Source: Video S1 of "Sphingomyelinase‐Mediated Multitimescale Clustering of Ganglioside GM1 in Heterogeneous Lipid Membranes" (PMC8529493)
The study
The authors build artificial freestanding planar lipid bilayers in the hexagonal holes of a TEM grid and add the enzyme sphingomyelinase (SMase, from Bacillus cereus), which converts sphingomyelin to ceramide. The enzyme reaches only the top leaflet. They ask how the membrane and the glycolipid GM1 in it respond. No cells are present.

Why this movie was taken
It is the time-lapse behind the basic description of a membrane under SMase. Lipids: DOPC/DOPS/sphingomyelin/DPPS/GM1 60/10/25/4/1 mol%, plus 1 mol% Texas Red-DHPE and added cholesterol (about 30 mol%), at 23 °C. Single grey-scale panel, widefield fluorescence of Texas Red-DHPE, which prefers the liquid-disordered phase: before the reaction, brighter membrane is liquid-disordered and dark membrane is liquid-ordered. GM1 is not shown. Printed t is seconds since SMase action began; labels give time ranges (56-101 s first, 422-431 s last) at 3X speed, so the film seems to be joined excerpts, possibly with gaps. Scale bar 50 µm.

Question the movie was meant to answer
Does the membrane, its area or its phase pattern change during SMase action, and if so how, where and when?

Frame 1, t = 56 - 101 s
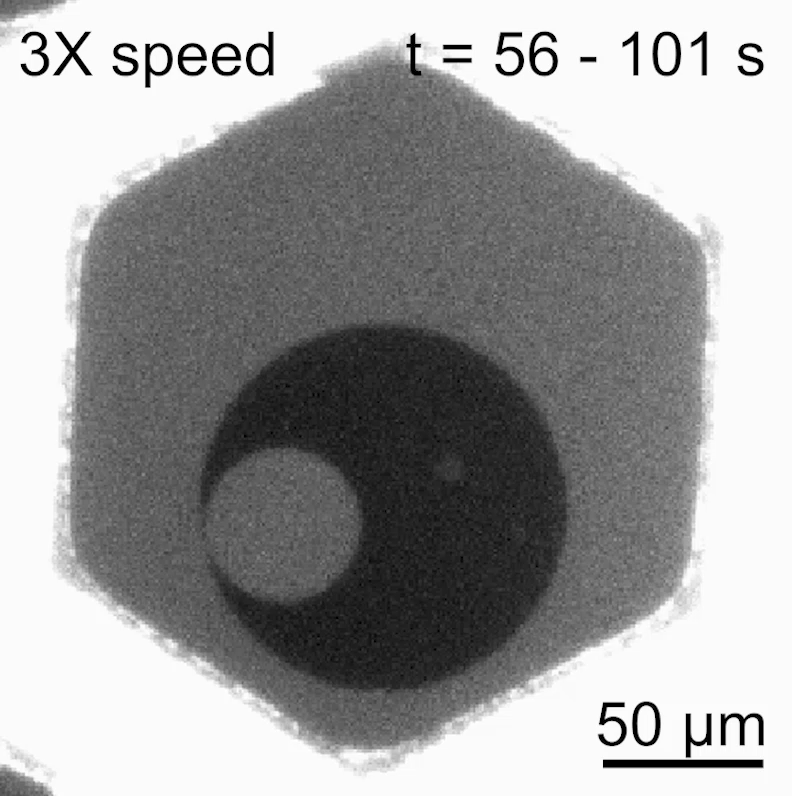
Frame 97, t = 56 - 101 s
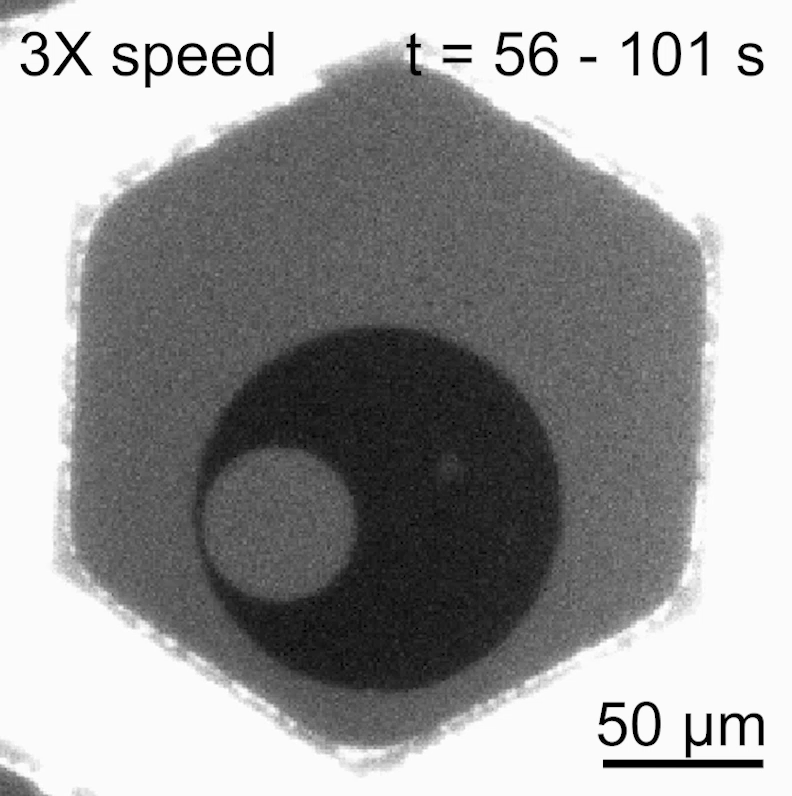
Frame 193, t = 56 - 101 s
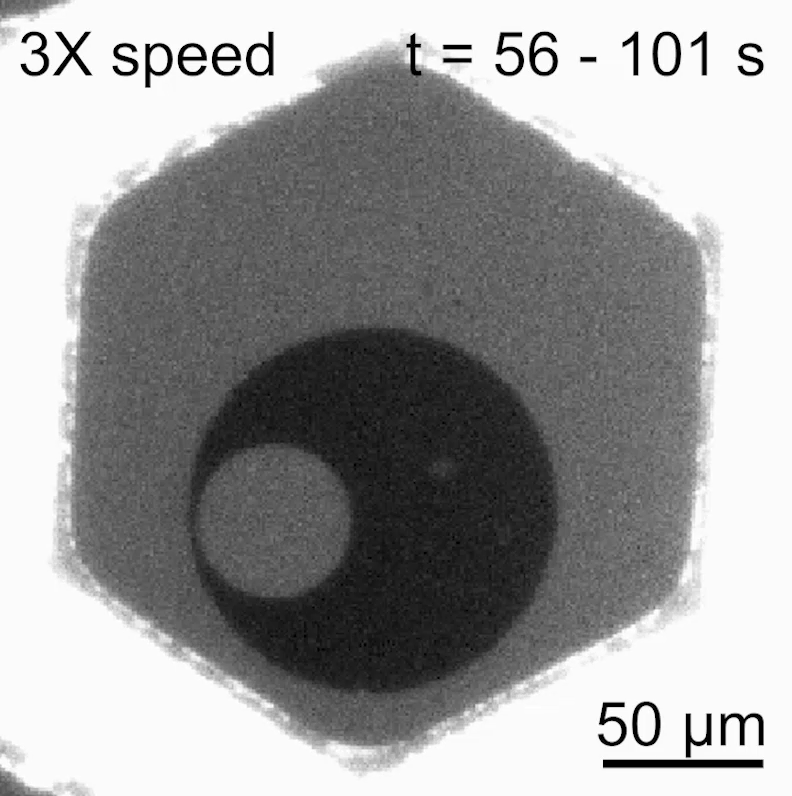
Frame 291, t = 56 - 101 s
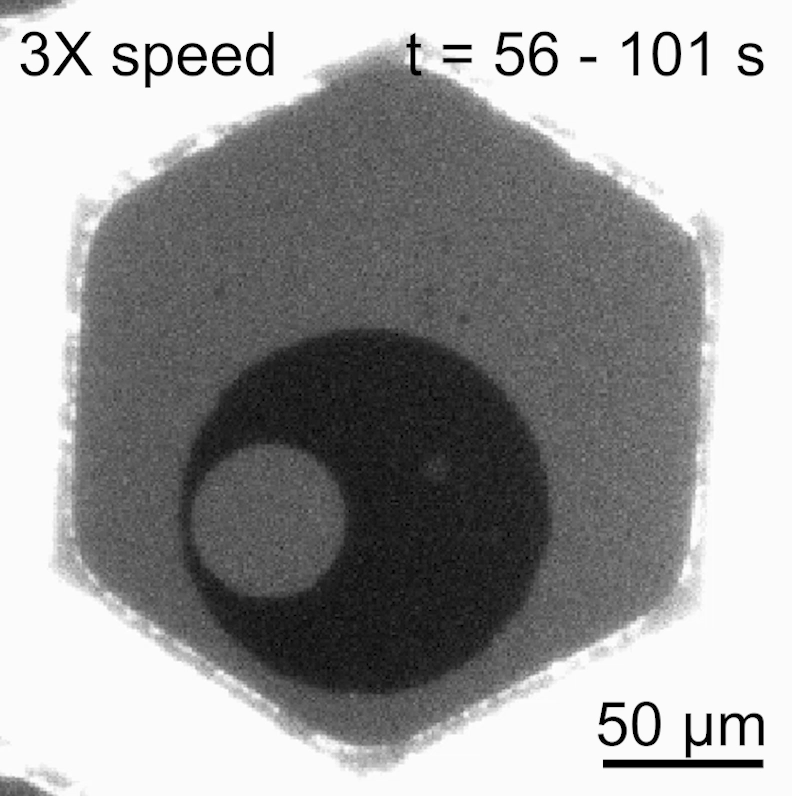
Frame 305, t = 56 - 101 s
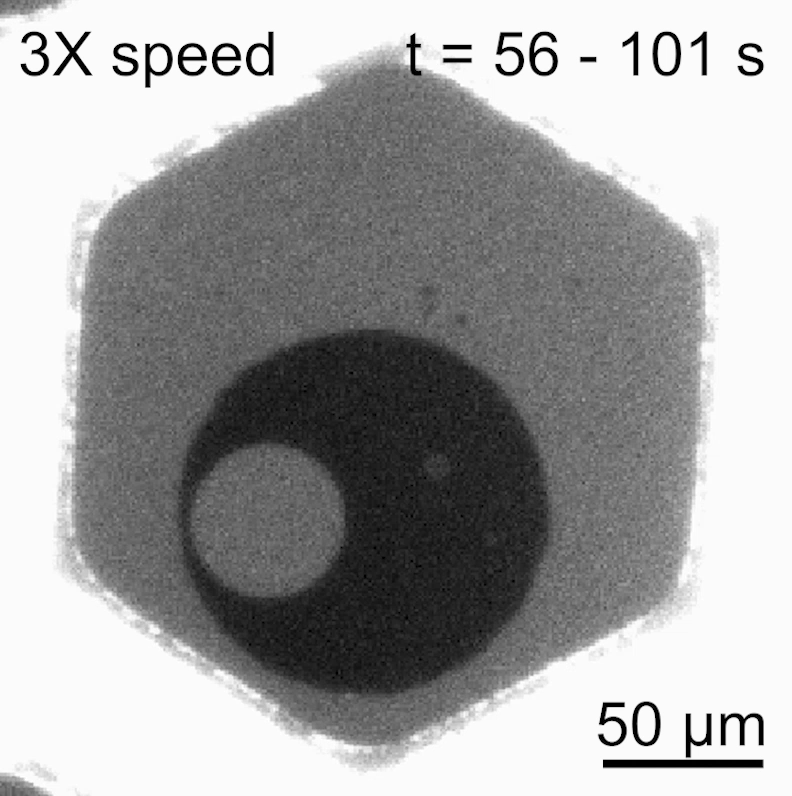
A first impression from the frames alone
The enclosed island does not shrink while the surrounding membrane does, which points to rim uptake over tighter packing. Seen: the free membrane loses about 11-13% of its projected area by 274-281 s. The ordered domain keeps its area until 179 s, so the surrounding disordered phase must lose a larger fraction, roughly 15% or more by my estimate from the note values. The island is disordered membrane cut off from the rim by an unbroken ordered ring, and it goes from about 48 to about 50 µm across. It also makes dye-poor patches, so the reaction reaches it. Inference: if ceramide condensed the disordered phase everywhere, the island should have narrowed by about 3-4 µm by 281 s. Its failure to shrink favours disordered membrane leaving through the rim reservoir. This internal control was not used in the notes, which called the two causes inseparable. Caveats: the island could gain membrane converted from the ordered phase, and focus error is about 1 µm.

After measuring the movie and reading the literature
Enclosed membrane patch keeps size while surroundings shrink
In one filmed artificial membrane treated with sphingomyelinase, the fluid part touching the frame lost about a sixth of its area while a fluid patch walled off inside an ordered domain did not shrink, which suggests, but does not prove, that membrane is lost into the rim and is not simply packed tighter everywhere.

The test that would settle this, whether the rim gains what the membrane loses, cannot be run: rim and grid are near saturation, and there is no enzyme-free or second movie. What follows is one membrane with one island, plus stills.

Sphingomyelinase makes ceramide, which packs tightly, and the source paper presumed that this shrank its disordered membrane. The movie holds a control it did not use: a disordered island enclosed by the ordered domain, cut off from the rim.

Seen: by 172-179 s the outer disordered membrane has lost 10.5% of its area and by 274-281 s 17% (12-19% across rim thresholds). The island does not shrink by three measures: +2.6% by edge, 47.7 to 49.5 µm by circle fit, +5.3% by integrated dye at 274 s. Up to 172 s the dye measure is flat (-0.3%), so true growth is uncertain. A simulated 17% contraction reads 43.4 µm and blur does not produce growth. Patches form in the island at least as densely as outside, so the enzyme reaches it.

The main rival is condensation everywhere, hidden in the island by ordered membrane turning disordered. Up to 172 s this fails: the ordered area does not fall at any threshold. After that it is weaker ground. Between 140 and 274 s the ordered area falls by 0 to 256 µm2 depending on threshold, which at the extreme could nearly pay for the masking. Early leakage across a ring only a pixel or two wide is also possible. Brightness helps moderately: condensation of the outer phase alone should lower the island/outer ratio by 12% over that time, and three sectors gave -2.9, +2.1 and +6.5%. Lighting limits this to about ±6%.

Inferred: the outer membrane feeds the Plateau-Gibbs border, drawn as an oil wedge in Fig. 1a. Its edge recedes from the hole. In related bilayers area changes with contact angle. How the enzyme would shift that balance is untested.

By eye, 3 of 3 further enclosed islands in 2 of 2 further shrinking membranes keep their width (Fig. S2 row 4; Fig. 5c). Three other membranes cannot be scored because islands merge, open, or the membrane hardly shrinks.

The paper plots all disordered membrane together. The nearest paper is the source itself; what is new is the island as a control. The observation is confirmed; the rim reading is favoured at about 60%, and some condensation remains compatible.

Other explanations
1. Ceramide condensation of Ld everywhere (paper's presumption), as main cause: about 8%. For: cited prior work. Against: island would read about 43-44 µm at 274 s and about 45 µm at 172 s; it reads 49.5 and 48.9. A few per cent of condensation is not excluded.

2. Condensation everywhere, hidden in the island by Lo conversion or lipid crossing the ring: about 18%. For: Lo falls 0 to 256 µm2 between 140 and 274 s depending on threshold, so after 172 s the area budget does not exclude it; the early ring is thin. Against: to 172 s Lo does not fall; the Lo domain has a longer outer border that should take much of any conversion; and the outer phase should look denser than a diluted island, which is not consistently seen.

3. Enzyme spares the island: about 3%. Against: patches there are at least as abundant.

4. Bulging or tilt: about 5%. Against: the island would foreshorten too. For a small share: part of the field is softer at 274 s.

5. Segmentation, focus, or bright debris hiding the outer edge: about 4%. It moves the size (12-19%), not the sign; Fig. 2b shows the same overall fall.

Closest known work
Nearest: PMC8529493 (opened, source). Same data; area loss reported and put down to condensation. Left as new: the enclosed island and its use as a control against that cause.

PMC5159868 (opened passages): in freestanding bilayers with SPAN 80, bilayer area changes together with contact angle. Same: area set at the border. Differs: no enzyme or domains; area grows during formation. So border-set area is known; its use here is not in what I read.

PMC3338491 (opened passages): sphingomyelinase D; C12SM giant vesicles shrink, DOPC/egg SM/cholesterol ones do not. Differs: product ceramide-1-phosphate, no rim.

PMC11348069 (opened passages): TEM-grid planar membranes with R9 peptide; Lo area falls by dissolution. Differs: no enzyme; no border or island analysis in passages read.

Ten searches found no enclosed-domain control for border uptake; open titles and abstracts only.

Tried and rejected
Plain thresholding of Lo: the hole did not close early and in some late frames, so radial profiles were used. Rim dye budget: not possible, near saturation. Absolute intensity: steps between excerpts. Single-number brightness ratio: sector check shows lighting bias of several per cent, so my earlier claim that the outer region lost 22% of its dye is withdrawn as too precise. The claim that Lo is constant to 281 s is narrowed to 172 s. Final excerpt kept out of the argument: Lo is being converted. Patch fractions before 140 s (<0.7%) are near noise.

